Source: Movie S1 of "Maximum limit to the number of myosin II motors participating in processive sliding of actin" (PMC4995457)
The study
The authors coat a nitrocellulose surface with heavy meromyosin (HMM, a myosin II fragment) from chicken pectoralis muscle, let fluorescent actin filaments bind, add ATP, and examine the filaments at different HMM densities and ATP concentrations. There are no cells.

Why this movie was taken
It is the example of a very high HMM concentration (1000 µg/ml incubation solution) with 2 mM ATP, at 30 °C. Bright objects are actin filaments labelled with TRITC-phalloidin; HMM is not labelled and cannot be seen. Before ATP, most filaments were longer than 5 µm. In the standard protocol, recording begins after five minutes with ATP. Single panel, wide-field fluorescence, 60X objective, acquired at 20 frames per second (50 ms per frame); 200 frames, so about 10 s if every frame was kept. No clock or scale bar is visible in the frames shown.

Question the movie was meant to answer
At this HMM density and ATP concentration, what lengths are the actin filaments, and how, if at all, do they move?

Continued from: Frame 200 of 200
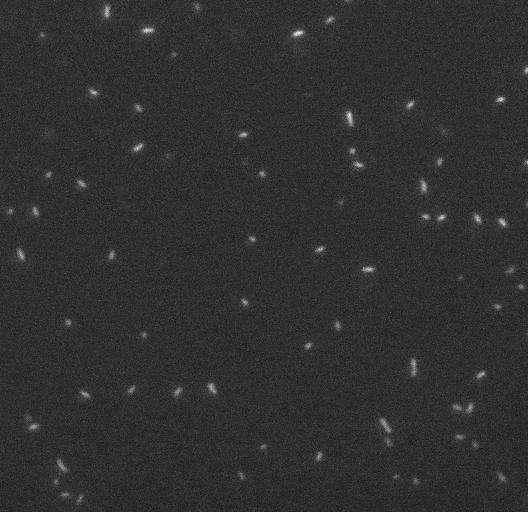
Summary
Heavy meromyosin heads fixed to the surface grip actin, pull it and release it with ATP. The actin was already short at the start, and its length range was the same at 10 s. From the first 0.1 s, many fragments glided lengthwise on independent headings at nearly one pace, about 13 apparent rod lengths per second, varying by only about 12% between fragments; each heading was probably set by the fragment's own polarity. At any moment about as many pieces were held as gliding, and nearly a fifth crept. More than a dozen rods and spots, including the elongated lower-right filament, kept their places for all or nearly all of the 10 s. Others let go after anything from 0.2 s to about 5 s and glided on, usually with no visible contact, probably as resisting heads detached. Fragments also blurred and sharpened within 0.05–0.2 s, probably losing and regaining grip. Contacts resolved as crossings, and the likeliest-looking breaks proved to be separate pieces that had met, or loose actin caught between two gliders (4.2–4.8 s). Fragmentation therefore probably happened mainly before recording, which the movie itself cannot show.

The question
The filaments are nearly all short rods or spots, and no long filament like those before ATP appears (frames 1 and 200). Without a scale bar, I would guess about 1 µm or less; optical blur sets a lower limit on apparent length, while movement during the exposure adds only about a tenth. Movement is mixed: about two fifths glide lengthwise, turning easily, a similar share is held, and the balance hardly changes over 10 s. The dimmest, presumably shortest gliders run about a tenth slower than the brightest, perhaps because they meet fewer heads. The movie answers clearly that actin is short and that many pieces still glide, but only partly gives length and speed. It does not show that high HMM density caused the shortening. The companion movies taken, by file order, to be 25 and 100 µg/ml with 2 mM ATP contain longer, curved filaments, and another shows a long gliding filament bending and shedding a short piece. In separate work, however, raising HMM density had little effect on severing by motors alone [PMC7948409].

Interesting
1. Hold times spread continuously, from 0.2 s stalls through holds of 1–5 s (a rod left of centre let go after about 5 s) to anchoring for the whole 10 s. A varying number of ATP-insensitive heads per fragment could explain the spread better than two classes of attachment; in other work, removing or blocking such heads raises the motile fraction [PMC6494787]. I am fairly sure of the pattern, less of the cause. Longer recordings, with and without blocking actin and across ATP concentrations, would give the full distribution.

2. Several faint, diffuse patches, as at left of upper centre, stay in place with steady brightness from frame 1 to 200. Freely diffusing actin would wander or vanish, as other patches here do, so these are fixed; this corrects my first reading of such patches as possibly free. Their steadiness favours out-of-focus deposits, though fast waving of a tethered end could average to the same look. Refocusing or TIRF would decide.

3. Some fragments blur, then travel back along their path. They may detach, flip and rebind, so even dense motors would hold short actin loosely. I am only moderately sure, since sharp turns or a second piece could mimic it. Polarity-marked filaments, methylcellulose and faster imaging would test it.

